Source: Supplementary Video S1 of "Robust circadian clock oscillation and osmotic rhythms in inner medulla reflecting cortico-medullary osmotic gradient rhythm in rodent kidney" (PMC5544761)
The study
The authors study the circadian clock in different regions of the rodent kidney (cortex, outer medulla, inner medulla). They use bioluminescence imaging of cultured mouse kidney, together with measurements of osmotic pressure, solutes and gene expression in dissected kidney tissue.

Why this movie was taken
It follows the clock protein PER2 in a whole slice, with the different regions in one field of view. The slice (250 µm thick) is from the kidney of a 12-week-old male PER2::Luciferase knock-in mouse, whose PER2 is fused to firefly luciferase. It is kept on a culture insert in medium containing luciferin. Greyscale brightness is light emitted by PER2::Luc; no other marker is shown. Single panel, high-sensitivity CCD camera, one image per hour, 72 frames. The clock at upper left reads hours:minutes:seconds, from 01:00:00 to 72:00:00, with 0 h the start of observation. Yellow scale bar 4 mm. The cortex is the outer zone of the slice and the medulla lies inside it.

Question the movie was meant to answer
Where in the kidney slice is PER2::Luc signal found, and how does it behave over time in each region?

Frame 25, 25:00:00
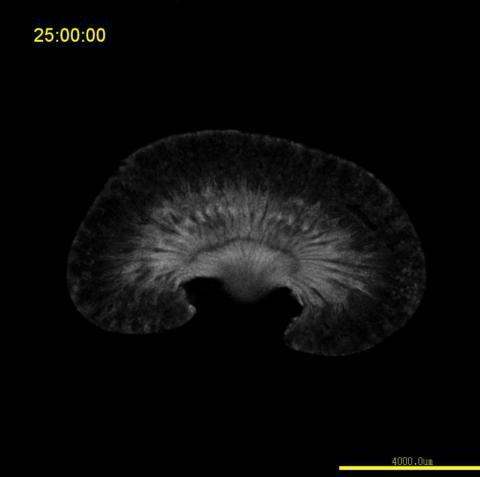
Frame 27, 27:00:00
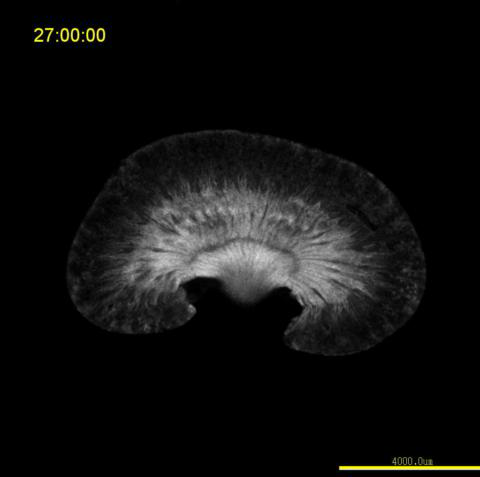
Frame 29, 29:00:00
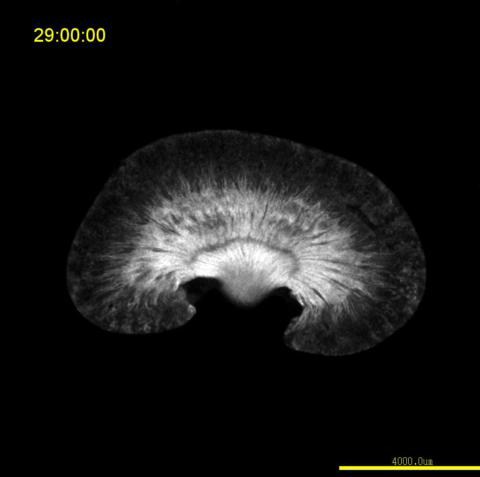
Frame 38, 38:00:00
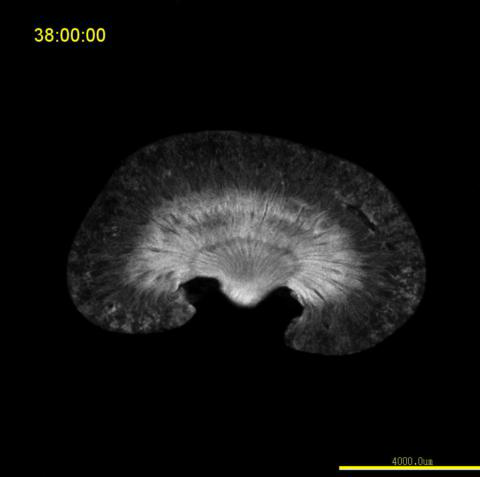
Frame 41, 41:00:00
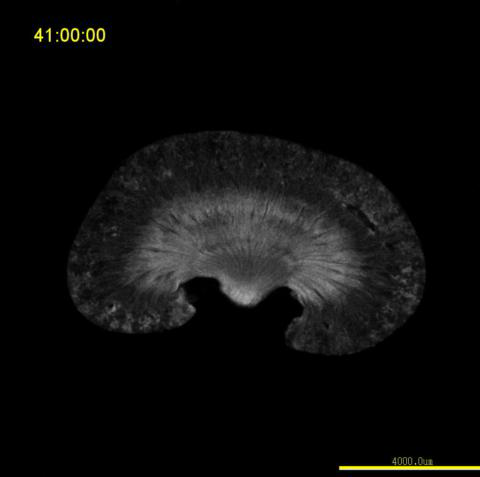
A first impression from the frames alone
The inner medulla changes from trailing the outer medulla to leading it, as if the two ran at different periods. Seen: near the first trough the outer medulla turns upward slightly before the inner. By about 49-53 h the inner medullary base leads, and by 61-69 h the inner medulla is dark while the outer medulla is still bright. Inference: the inner medullary cells may have a shorter free-running period, with coupling across the junction too weak to hold the regions together. The alternative is a transient, with each region resettling after slicing and loss of hyperosmolality. A shared change in luciferin would not reorder the regions.

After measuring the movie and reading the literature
Inner kidney clock overtakes its neighbour in culture
In one cultured mouse kidney slice, the clock signal in most of the inner medulla started about one hour behind the surrounding outer medulla and ended about two hours ahead less than two cycles later; whether this lasts or is a settling-in effect of culture is not known.

Three tests the wider claim needs could not be run: longer recording, more slices, and media or cutting controls. So a lasting period difference and weak coupling remain untested. What follows is one slice over two cycles.

Within it, the reordering is real. All 27 inner-medullary tiles outside the papilla tip turn upward later than the outer medulla at the first trough, and all 27 are earlier at the second trough, the second half-rise and the third peak. With the tip included, 39 of 39 start late and 33 of 39 end early; the six exceptions at the third peak are in the tip, which gains on the outer medulla without passing it. The offset runs from +1.2 h to about -2.1 h at the third peak. The interval between like events is shorter than the outer-medullary median in 39 of 39 tiles by four measures. At the third peak, timing steps by 3 h across 8 pixels at the junction, and a smooth base-to-tip gradient follows.

Display rescaling, drift and left-right comparison do not change the order. Same-period simulations with different damping do not reach the half-rise or peak gaps.

Several measurements cut against a simple period story. Trailing holds in every tile only at the first trough, after a clipped decline. Among the eight least clipped tiles the reversal holds, but runs only from +1.8 to -1.1 h. The interval gap shrinks from 2.9 to 1.3 h across successive windows, and the lead stalls once. Fitted periods vary by up to 2 h with method, and the cortex agrees with either region depending on method. The last lead is 1 h by steepest log slope. Late darkness of the inner medulla is partly amplitude loss.

I therefore read this as real regional drift, with a culture transient somewhat more likely than a lasting period difference. The slice went directly into standard medium, so the inner medulla presumably lost its high solute; but in cartilage and disc only hyperosmolarity resets the clock, so an osmotic cause is open. A slow outer medulla would look the same as a fast inner one.

The paper plots the regional curves in separate panels of Fig 1e, where the reordering is latent, and discusses only rhythm and amplitude. Drift apart in culture is known for cells in hypothalamic slices; what is left as new is one kidney region overtaking its neighbour. Recording 6-8 unsaturated days from several slices, in iso- and hyperosmotic medium, would decide.

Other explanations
1. Transient after slicing and osmotic loss (0.55, not excluded). For: only the first cycles; shrinking gap; slice put directly into DMEM-based medium; osmotic rises shift PER2::Luc rhythms by hours in cartilage and disc (PMC10646113). Against: that paper finds no resetting by hypo-osmolarity, the direction expected here (kidney not tested); the IM still leads at the last fall.
2. Trend, damping or clipping alone (0.07). For: trough 1 follows a clipped decline, trough intervals are biased by -1.3 to +0.2 h in simulation, and less clipped tiles give a smaller effect (though they lie deeper, nearer the tip). Against: unclipped half-rises show it in 39 of 39 tiles; detrended log crossings still put IM ahead by 0.9 h falling and 1.9 h rising.
3. OM slow rather than IM fast: undecided. Cortex tile intervals are near the IM (25.0-25.5 h, SD about 2 h), but log fits put cortical period at 26.6-28.4 h, mostly near OM. The cortex cannot arbitrate.
4. Changing cell contribution, e.g. faster loss of some IM cells (about 0.08): possible, since IM amplitude falls faster; no cell marker, untested.
5. Shared luciferin loss, display scaling, drift: rejected; a shared change cannot reorder regions, and rescaling and tracking leave the timings unchanged.

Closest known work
Nearest: PMC5544761 (source, opened): same slice and curves; new here are the regional timing comparison, the counts and the base-to-tip map.
PMC2745382 (passages read): in mediobasal hypothalamic slices cells start synchronized, drift apart and damp. Same kind of event; differs in organ and in being cell by cell rather than one region overtaking another.
PMC4961434 (passages): heart ventricle explants keep a narrower range of periods than dispersed cells; a contrast.
PMC3017566 (passages): SCN slices differ regionally in phase, but rostrocaudal slices not in period.
PMC10646113 (passages): hyper- but not hypo-osmolarity resets clocks in cartilage and disc; bears on rival 1.
PMC5749732 and PMC2928449, passages read: background only.
Ten searches returned no other paper comparing IM and OM timing in culture; limited to openly licensed titles and abstracts.

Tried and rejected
My earlier wording that the lead grows at every event: wrong, it stalls between half-rise 2 and peak 3.
Fitted period as a headline: order stable (8 of 8) but values depend on window and model.
Trough-to-trough as a headline: most biased by the clipped first decline.
Cortex as arbiter: too noisy and method-dependent.
Steepest log slope: hourly, coarse; IM/OM 24/24, 41/42, 50/52, 68/69 h, so the last lead is only 1 h by this measure, smaller than the 2.5 h from the 60% fall.
Drift: rim moves about 7 px late; tracked ROIs unchanged.

